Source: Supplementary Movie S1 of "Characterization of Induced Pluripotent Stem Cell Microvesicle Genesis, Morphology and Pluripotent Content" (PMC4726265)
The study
The authors culture mouse Nanog-GFP induced pluripotent stem cells (iPSCs), collect the membrane-bounded microvesicles they shed into the medium, and examine the vesicles' release, size, shape, RNA and protein content, and interaction with retinal progenitor cells.

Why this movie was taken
It is a sample of the raw NanoSight NS500 recording used for nanoparticle tracking, from medium conditioned by iPSCs for 12 h. No cells are in view. The medium was spun at 500 g and 10,000 g to remove cells and debris, then diluted 1:20 in PBS. A laser illuminates the suspension and particles are detected as points of scattered light moving by Brownian motion; there is no fluorescent label, and brightness is scattered light. Single greyscale panel, 640 by 480 pixels, 395 frames. The text describes a 20 s video; the frame interval is not stated, and no clock or scale bar is visible in the frames supplied.

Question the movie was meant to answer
What particles are present in the conditioned medium, and how do they move, so that their size and number can be estimated?

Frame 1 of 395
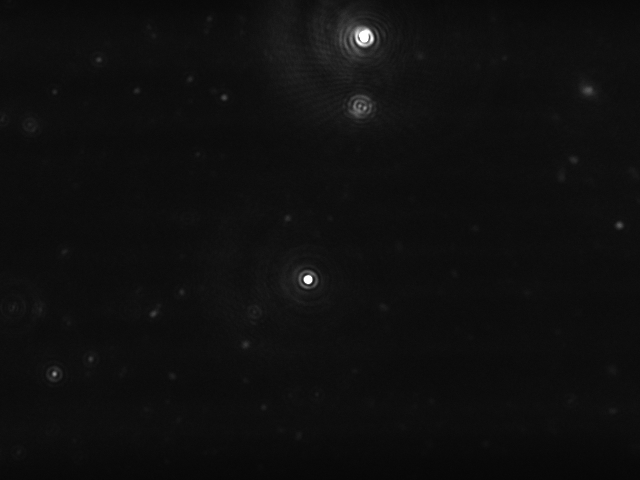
Vesicles shed by mouse iPSCs are suspended here away from their parent cells, mixed with whatever else of similar size survived the spins. In living cells, microvesicles bud outward from the plasma membrane, while exosomes are released when multivesicular bodies fuse with it; both enclose cytoplasm in a lipid bilayer and can carry RNA and protein to other cells. These particles accumulated over 12 h, but the 10,000 g step probably also removed some of the largest microvesicles.

The population looks mixed: dozens of faint points share the field with a few intense scatterers. Scattering rises very steeply with diameter, roughly the sixth power for particles well below the wavelength, so the brightest are probably large vesicles, clusters or residual debris, and the faint ones smaller vesicles. Their rings are diffraction and defocus, not membranes. Without a label, protein aggregates or medium-derived lipoproteins cannot be excluded.

The recording will probe thermal motion: water molecules buffet each particle, and smaller ones diffuse faster, so tracked steps yield a hydrodynamic diameter by the Stokes–Einstein relation. The particles are well separated after dilution, which suits tracking, but one frame cannot yet show their movement or distinguish diffusion from flow.

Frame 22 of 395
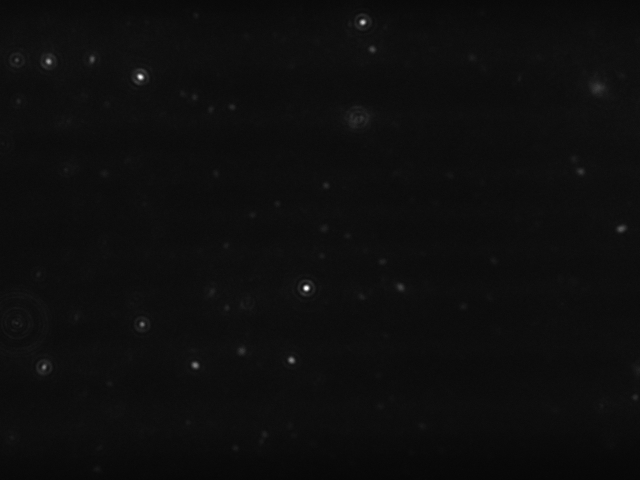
Thermal motion is now shuffling the particles, and there is no sign of a strong common flow. The bright scatterer near the upper edge wandered back and forth and ended slightly higher, while the central one shifted a little sideways and down. Many fainter points changed place so much that they cannot be matched with confidence. That contrast fits smaller vesicles diffusing faster, although some of the slow particles could be loosely held at a surface.

The largest change is in the upper-edge scatterer: it kept its broad halo for most of the interval, then lost most of its signal within a frame or two (about 0.1 s if the video lasts 20 s), leaving a compact point a short step away. The central scatterer dimmed, flared, nearly faded and then partly recovered while staying in almost the same place. Vesicles would not swell and shrink that quickly, so both probably turned as irregular clusters or moved through uneven light or focus. I should therefore qualify my earlier reading: brightness in one frame is a weak guide to size, and displacement is the better measure. Points brightening near the upper left probably diffused into the detection depth or turned; nothing here shows new release, since no cells are present.

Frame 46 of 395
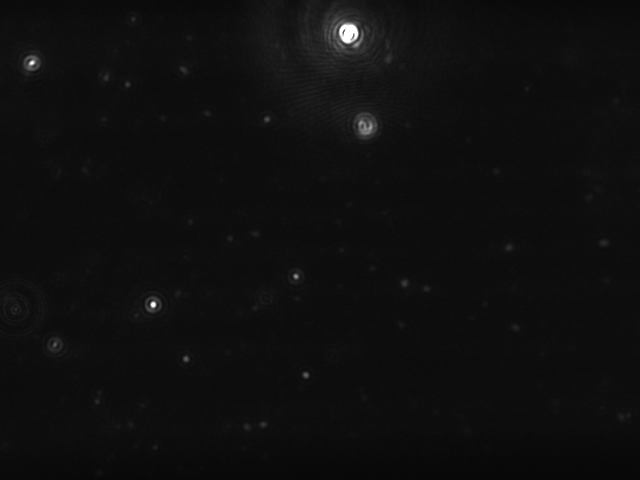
The particles keep diffusing independently, without a visible shared drift: over roughly a second (if 395 frames span 20 s), the persistent upper-left scatterer shifted outward while a lower-left one moved inward and up. Several also faded or brightened with little sideways movement. The central one flared, nearly vanished and partly recovered again, which fits particles crossing the thin lit, focused layer, although tumbling would look similar.

The scatterer near the upper edge brightened in steps, surged, dipped within a single frame, then surged again until its large saturated core and halo returned. It had been as bright as this at the start, so this is a recovery of signal, not growth; it is probably a large vesicle, aggregate or residual debris reaching stronger illumination or turning. A small particle stayed beside it for part of the interval but was still separate when the brightening began, so fusion or clumping need not explain it. The ringed particle below also brightened, perhaps partly from its neighbour's scattered light. Such glare can hide small vesicles nearby, biasing the count against them.

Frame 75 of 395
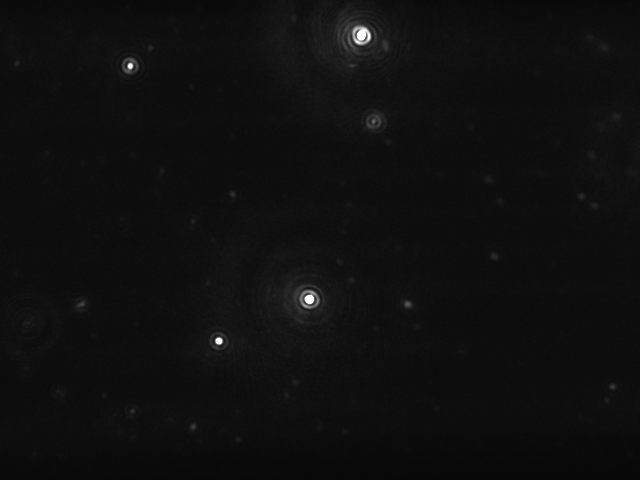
The population in the detection depth is turning over as particles diffuse through it. The bright scatterer now at upper left is not the earlier one: that particle faded near the edge while another brightened farther in, so matching only the two end frames would invent a long jump. The lower-left scatterer also faded after creeping downward, and the bright one now right of its last position is probably a neighbour that had dimmed.

The central particle flared, vanished from view, returned faintly, then surged to saturation within about a quarter second (if the video lasts 20 s), moving little sideways. Diffusion should give similarly small steps in depth, so I now favour turning of an irregular cluster or uneven illumination over crossing the whole layer, as I suggested before. No visible bright partner merged with it.

The two scatterers near the upper edge only wandered locally, fitting large, slowly diffusing particles or loose attachment to a surface.

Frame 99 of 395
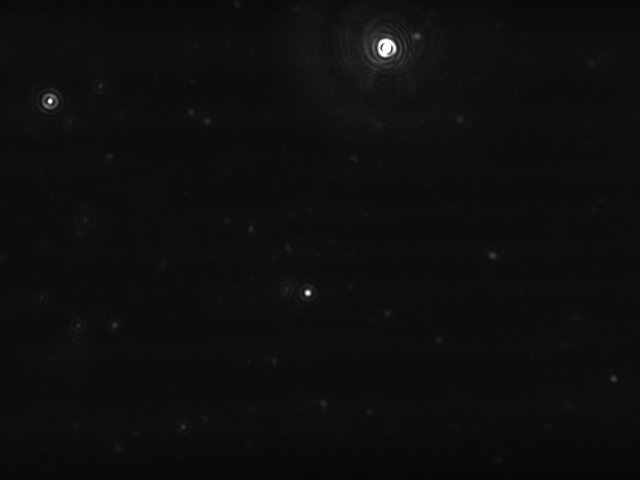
The particles are still diffusing independently, and the lower-left scatterer now gives the clearest sign of an irregular body turning. Its outline stretched one way, then another, while it dimmed without moving far, and it is no longer visible by the end. A vesicle cluster or elongated debris tumbling would do this, although two unresolved particles or movement during exposure remain possible. The central scatterer faded almost completely and returned nearby, with a faint ringed neighbour visible beside it as a separate body, so brightness alone again misleads.

Near the upper edge, the brightest particle wandered appreciably, and the one below also kept stepping, up and then back down, before fading. Its steps are only slightly smaller than its neighbour's, so a firm hold on a surface looks unlikely for either. A small particle moved around the bright one and then away, so the two were probably passing neighbours, not a stable aggregate.

The upper-left scatterer did not leap outward: it dimmed while a fainter neighbour brightened nearer the edge. Linking them as one track would exaggerate diffusion and underestimate particle size.

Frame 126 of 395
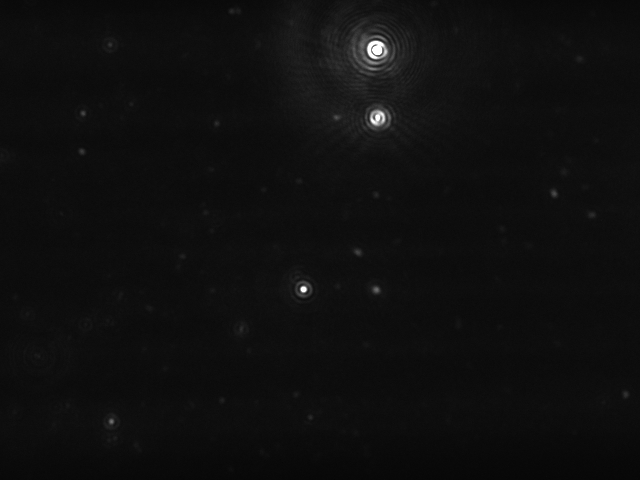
The particles keep wandering without a visible common flow, and the scatterer below the brightest one shows that fading is not loss. It persisted as a dim point, surged for a single frame (about 0.05 s if the video lasts 20 s), fell straight back, and surged again about 0.3 s later, barely shifting sideways while its bright neighbour moved out and back. Switching that brief favours a large irregular cluster or debris turning through an orientation that scatters strongly, although uneven illumination could contribute.

Near the centre, the focused particle flared, faded over about half a second, almost vanished and returned. A faint ringed companion stayed beside it and was resolved as a separate spot in many of these frames, so the blinking belongs to the focused particle itself and need not be two neighbours taking turns. That again fits a body turning or moving through uneven light.

Several small particles briefly lined up beneath the bright pair, but their spacing soon changed, so they were probably separate vesicles aligned by chance, not a chain. The upper-left particle moved inward over several steps, then dimmed. A tracker that drops dim particles would recount them as new ones.

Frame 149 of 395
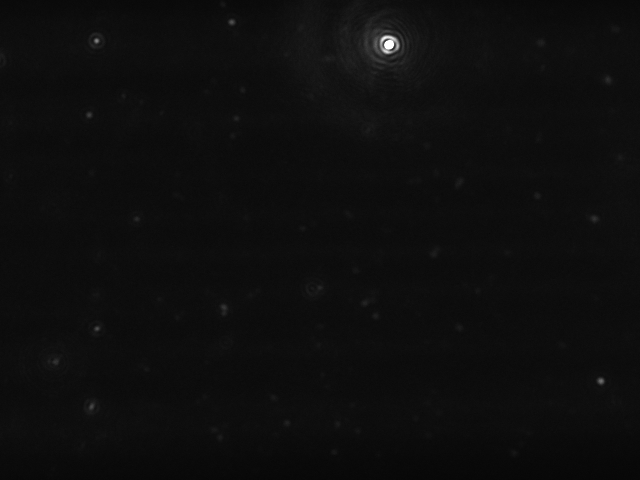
The particles keep diffusing independently, and the central focused particle and its ringed companion behave as two separate bodies. They were side by side at first, drew together until they overlapped while both were bright, then parted slightly as the focused one dimmed, leaving a small gap. Overlap followed by separation shows no fusion. Because the focused particle had flared and faded while clearly resolved, the pair does not explain its blinking; turning or uneven light still fits better. The bright point that flared just beyond them was already a separate faint neighbour, so the central particle did not leap there.

The scatterer below the brightest one dropped for a single frame and sprang back, stretched into lobes, then faded in steps over about half a second (if the video lasts 20 s), shifted slightly and was almost lost. Its neighbour stayed saturated while wandering, so overall laser dimming cannot explain the loss. Tumbling of an irregular aggregate or debris particle explains the one-frame changes; the longer dim spell may need weaker local light as well. The sideways shift makes firm attachment less likely. No rupture or fusion is evident.

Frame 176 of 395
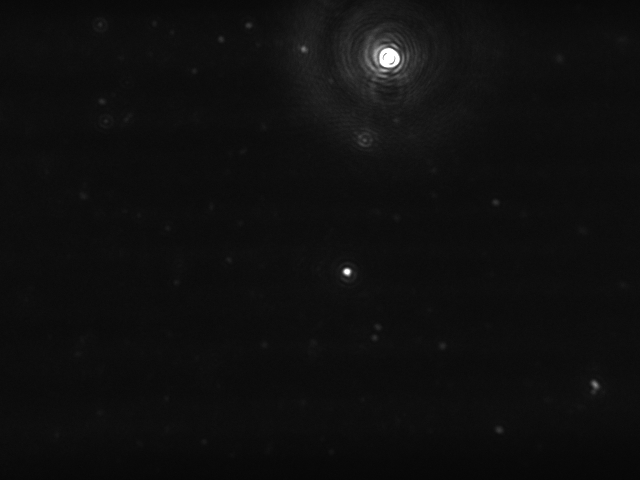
The vesicles and other particles continue to diffuse independently: the brightest scatterer moved downward while a fainter one to its right moved up and inward. The particle now bright near the centre is not the old central blinker. It brightened from a dim point while the ringed companion was still visible below it, then dimmed and flared again within about half a second (if the video lasts 20 s), moving little. Tumbling of an irregular cluster or uneven illumination could explain this.

Below the brightest particle, the scatterer that seemed almost lost persists as a faint, ringed spot, so it probably went out of focus or turned rather than disintegrating. The brightest one's saturated core and halo grew, probably from stronger scattering or defocus rather than vesicle growth.

At lower right, two separate particles drew closer and now nearly overlap. They may have collided, or merely be passing at different depths; fusion is not shown, and a tracker could merge them into one.

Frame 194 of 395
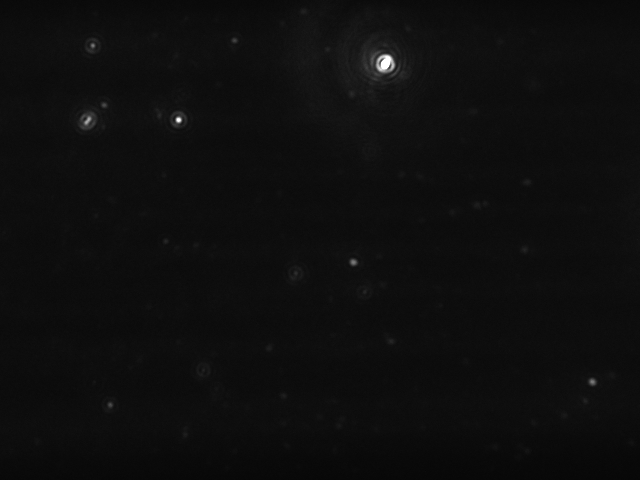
The particles keep diffusing independently, and close encounters are proving temporary. The lower-right pair separated soon after nearly overlapping, and two faint particles below the centre met and parted within about half a second (if the video lasts 20 s). They were probably passing at different depths or colliding without sticking, so neither encounter supports fusion.

The brightest scatterer's core and halo shrank quickly, then its core alternated between rounder and elongated. That supports my earlier reading that its enlargement was not vesicle growth, and fits a turning irregular aggregate or debris particle, though saturation obscures its true shape. At upper left, a faint ringed particle brightened, dimmed and became two-lobed, as a tumbling doublet or elongated particle might.

The scatterer below the brightest one flared for a single frame, faded, returned faintly with its usual rings and then almost disappeared while shifting slightly. Rings that keep their spacing argue against a large change of depth, so turning or weaker local light is more likely than leaving focus. The focused particle near the centre dimmed, recovered and dimmed again beside two faint ringed neighbours. A bright point appeared abruptly at upper left; it probably turned or entered the lit layer, since no cell is there to release it.

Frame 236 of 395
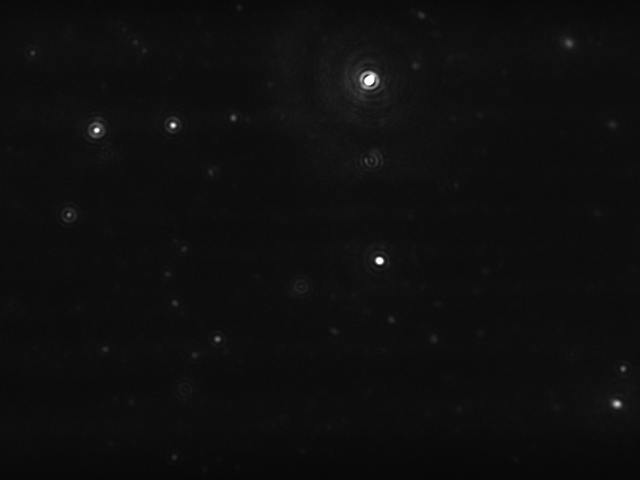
The particles keep diffusing without a strong common flow: over about two seconds (if the video lasts 20 s), the brightest scatterer wandered down and left while the focused one near the centre probably moved right. The lower-right pair met side by side and parted again, so even repeated contact, if they touched, left no lasting aggregate or fused vesicle.

At upper left, the two-lobed particle apparently moved down, flaring and then dimming, while a small neighbour above it brightened. The compact bright particle now near its old place is therefore probably that neighbour, not a doublet that rounded up. The other bright one there vanished before a similar particle appeared close by, so its identity is uncertain.

The brightest scatterer's halo shrank and then regrew as its core changed shape, again fitting a turning irregular body. The one below returned after a long dim spell with rings spaced as before, so it was not destroyed and had hardly changed depth; its loss of signal is better explained by turning or weaker local light than by defocus. A wide-ringed particle at lower left came and went for about a second. A similar pattern has haunted that region since the start, so it is probably one slow, well-defocused body that blinks, rather than a newcomer.

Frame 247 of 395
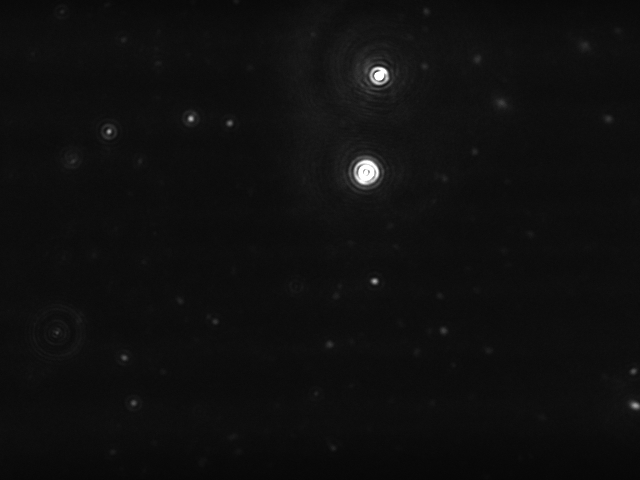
The scatterer below the brightest one is probably an irregular body turning in place. Its rings shifted between lopsided and nearly symmetrical as it brightened modestly, then it surged to saturation within about a tenth of a second (if the video lasts 20 s), barely moving. Because its ringed pattern persisted through the surge, it stayed out of focus: defocus explains the rings but not the brightness changes. A cluster or debris particle changing orientation fits better, though uneven illumination remains possible. No bright partner merged with it.

The focused central particle meanwhile diffused downward, nearly faded and partly recovered without spreading into wide rings, which again favours turning or illumination over loss of focus. At lower left, the wide-ringed particle appeared, vanished and reappeared close by. If it is one particle, it lingers there and switches its signal, and a tracker could count it twice.

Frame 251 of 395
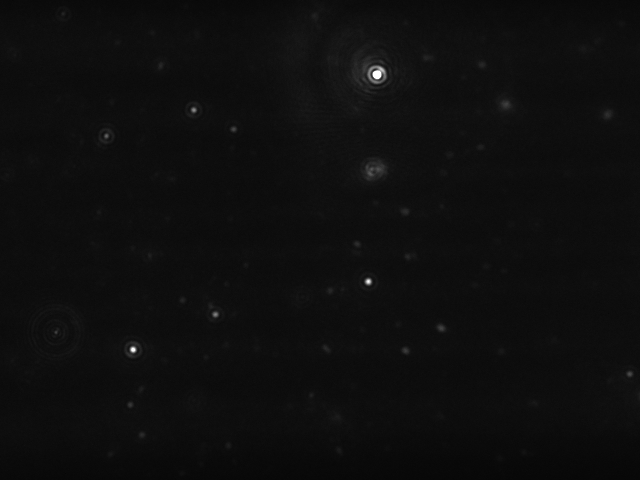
The scatterer below the brightest one is probably turning through a narrow orientation that throws light strongly at the detector. Its surge collapsed within a single frame (about 0.05 s if the video lasts 20 s), leaving a dim, ringed spot in nearly the same place that alternated between symmetrical and lopsided. A vesicle emptying or bursting is not needed to explain this, since it had been similarly dim shortly before. If it is a cluster or debris particle, light from its different parts interferes, so even a small rotation could switch the signal. Its neighbour stayed saturated, ruling out a general laser dip, though local illumination could still vary.

The wide-ringed particle at lower left stayed in place throughout, supporting lingering over passing through; it may be large or held at a surface. Nearby, a focused particle brightened abruptly with only a short step. The brighter member of the lower-right pair drifted out of view at the edge, ending its usable track.

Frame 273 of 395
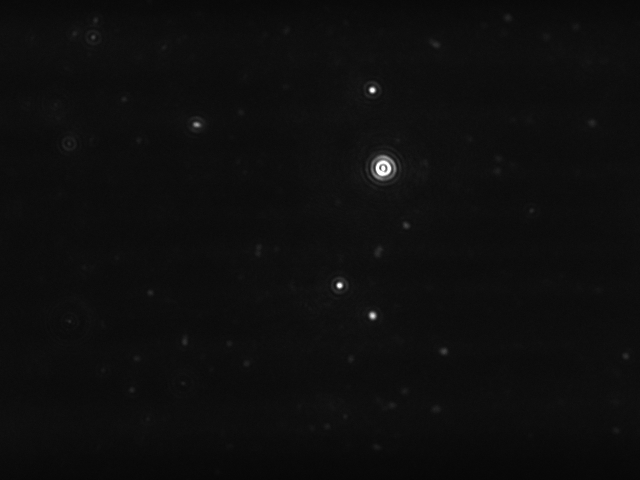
The brightest scatterer lost most of its signal without being destroyed, while the ringed one below it surged twice. The first flared and turned lopsided, then shrank over about half a second (if the video lasts 20 s) to a compact point slightly lower, which briefly brightened and fell again. Because it stayed sharp, turning of an irregular cluster or debris particle, or weaker local illumination, fits better than defocus. The lower one flared for a single frame early on, while its neighbour was still bright, and surged again for about 0.1 s at the end, after its neighbour had faded. Surges under both conditions show that the two switch independently, so neither a laser-wide change nor material passing between them is likely.

Near the centre, the focused particle drifted down, faded and probably returned lower still. The other bright point there was already visible as a faint neighbour before that fading, so linking the two would invent a sideways jump.

At lower left, the wide-ringed particle faded, flared for a few frames with rings of the same width, and faded again to a faint mark nearby. Constant ring width means little change in depth, so turning or illumination explains its blinking better than movement through focus; attachment is unproven. An upper-left particle became elongated, probably a turning body or two unresolved ones.

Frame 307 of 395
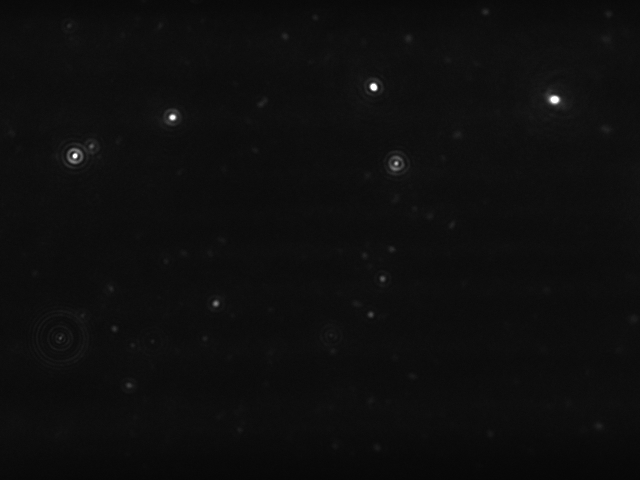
The ringed scatterer below the upper-edge particle is still behaving like an irregular body turning almost in place. It dimmed, surged to saturation for a single frame (about 0.05 s if the video lasts 20 s), fell back through two-lobed and lopsided patterns, and surged for one frame again about 0.8 s later. The particle above it was twice almost lost from view, with a bright ringed flare in between, and returned close by, ending brighter, so a gap in a track need not mean the particle has left.

The bright particle at upper right was a fainter, flickering, blurred point until it surged within about 0.3 s, probably by turning or entering stronger light.

At upper left, two ringed particles overlapped and parted but then stayed close together for most of the last 1.5 s. They did not visibly fuse; they may be loosely associated or at different depths. Near the centre, one particle diffused rightward as it faded, and its neighbour later dimmed; both remain as weak points.

The wide-ringed lower-left particle blinked on and off and crept downward and outward, so firm attachment now looks unlikely. Its rings became brighter but not wider, so it neither grew nor moved much in depth.

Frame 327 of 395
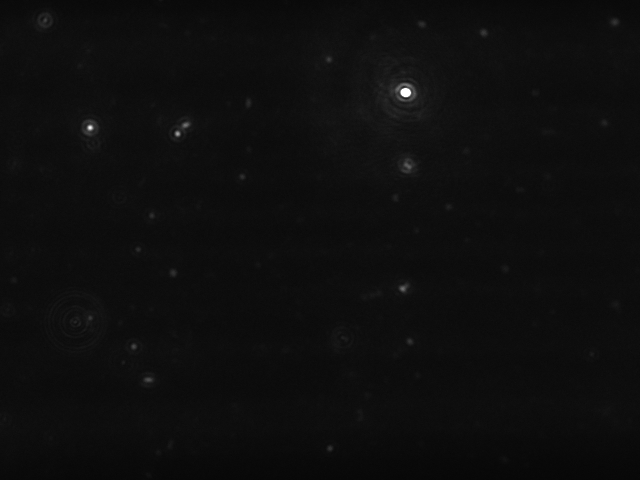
The upper-edge scatterer again shows that signal, not position, makes the sudden jumps. It faded to a faint point, then surged to saturation within about 0.2 s (if the video lasts 20 s) while drifting only modestly. The upper-right particle dimmed at the same time, nearly in place, so it did not jump toward the centre. The scatterer beneath flared, became two-lobed, briefly regained symmetrical rings, then faded and turned lopsided. All this continues to fit irregular clusters or debris turning.

At upper left, two focused particles moved closer, apart and closer again, so they are probably separate vesicles rather than a rigid doublet. Below the centre, another pair stayed close for about half a second and now nearly overlaps. They may be loosely associated or passing at different depths; fusion is not shown.

The wide-ringed lower-left pattern disappeared and returned higher and farther inward. If it is the same particle, it has reversed its earlier course, as diffusion allows.

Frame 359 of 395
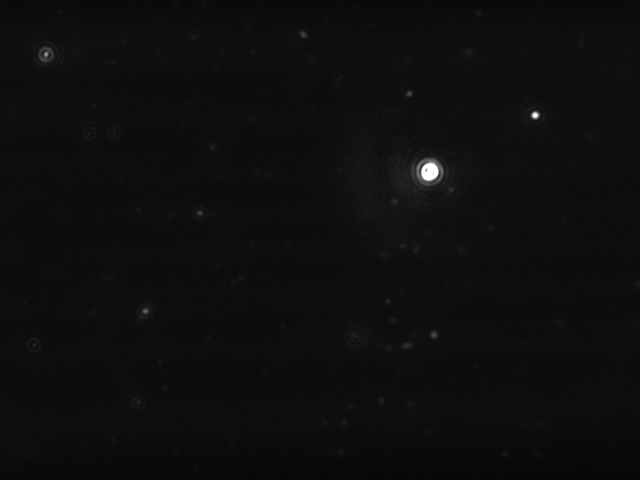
The ringed scatterer and the one above it swapped brightness without swapping places. The upper body faded, recovered, dimmed and flared, then fell to a faint point near its old position. Over the same final quarter second or so (if the video lasts 20 s), the lower one went from two-lobed and dim to saturated. Such independent switching again fits irregular clusters or debris turning; linking the two bright ends would invent a long downward step. The upper-right body also blinked with little travel.

The ringed one drifted visibly rightward over the interval, so my "turning in place" understated its diffusion, and firm attachment looks unlikely.

The pair nearly overlapping below the centre separated, so they did not fuse. The upper-left pair spread, met again and parted before fading, supporting separate vesicles over a rigid doublet.

The small ringed particle now at lower left is probably not the wide-ringed one shrinking: a similar spot appeared there shortly before the wide rings showed again farther inward.

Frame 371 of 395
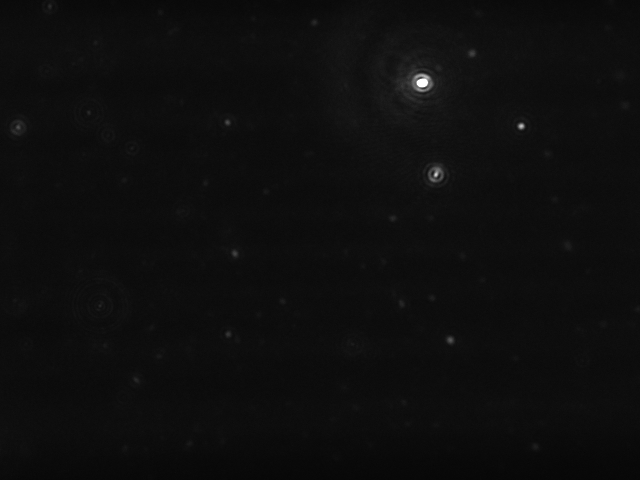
The ringed scatterer now gives its best evidence of an irregular body tumbling. Its surge collapsed within about 0.2 s (if the video lasts 20 s); then, over three successive frames, it showed two lobes stacked vertically, flared to saturation, and showed two lobes nearly side by side, before it dimmed. It barely moved, so rotation of a small vesicle cluster or debris particle probably explains a flash between two orientations. The lobes may be interference between its parts rather than the parts themselves.

The particle above it rose in uneven steps as it diffused slightly up and right, then surged to saturation within about 0.1 s. The ringed one had already faded, so the brightness again switched independently.

At lower left, the wide-ringed particle returned while the small ringed one was still visible nearby, confirming that they are two bodies. The ringed particle near the left edge is probably a separate neighbour, not the upper-left one displaced: both showed together before the latter was lost from view.

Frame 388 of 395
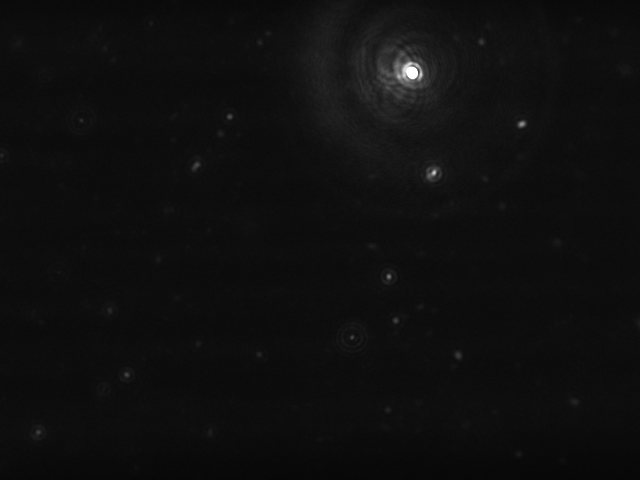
The particles keep diffusing independently, and the ringed scatterer again looks like an irregular body tumbling. Its lopsided centre became compact, flared to saturation for a single frame, stretched obliquely, rounded and brightened, then stretched again in under a second (if the video lasts 20 s), with only small back-and-forth steps. The upper body drifted upward while its halo shrank, then spread with lopsided fringes. Its core stayed saturated, so this is probably changing scattering and interference, not vesicle growth.

Below the centre, a faint point brightened nearly in place within about 0.15 s, too fast for assembly to be likely. A ringed particle nearby blinked but moved only slowly, so it may be large or loosely held. At lower left, one probably entered from the edge and moved inward; without matching drift elsewhere, diffusion suffices.

The recording supports a mixed population of diffusing particles, but scattered light alone cannot separate microvesicles from exosomes, protein aggregates or debris (PMC11477862).

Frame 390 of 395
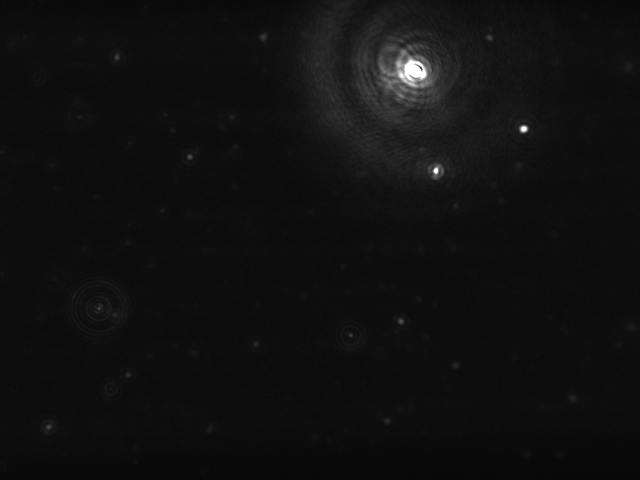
The particles change their scattering within single frames (about 0.05 s if the video lasts 20 s) while diffusing only short distances. The ringed scatterer went from an oblique core to a curved one and then a bright, compact one almost in place. Free rotational diffusion in water could do this for a body a few hundred nanometres across, so tumbling of a vesicle cluster or debris remains likely. The upper body's core broadened and stretched obliquely; the dark arc inside it is probably interference or detector overload, not a vesicle membrane.

Below them, the focused particle became lopsided and then was lost from view without travelling far, so it probably turned or left the lit layer; rupture is not shown. At lower left, wide rings reappeared abruptly beside a faint particle that was already there and persisted, so the two are separate bodies. The edge particle there kept moving inward and up without shared drift.

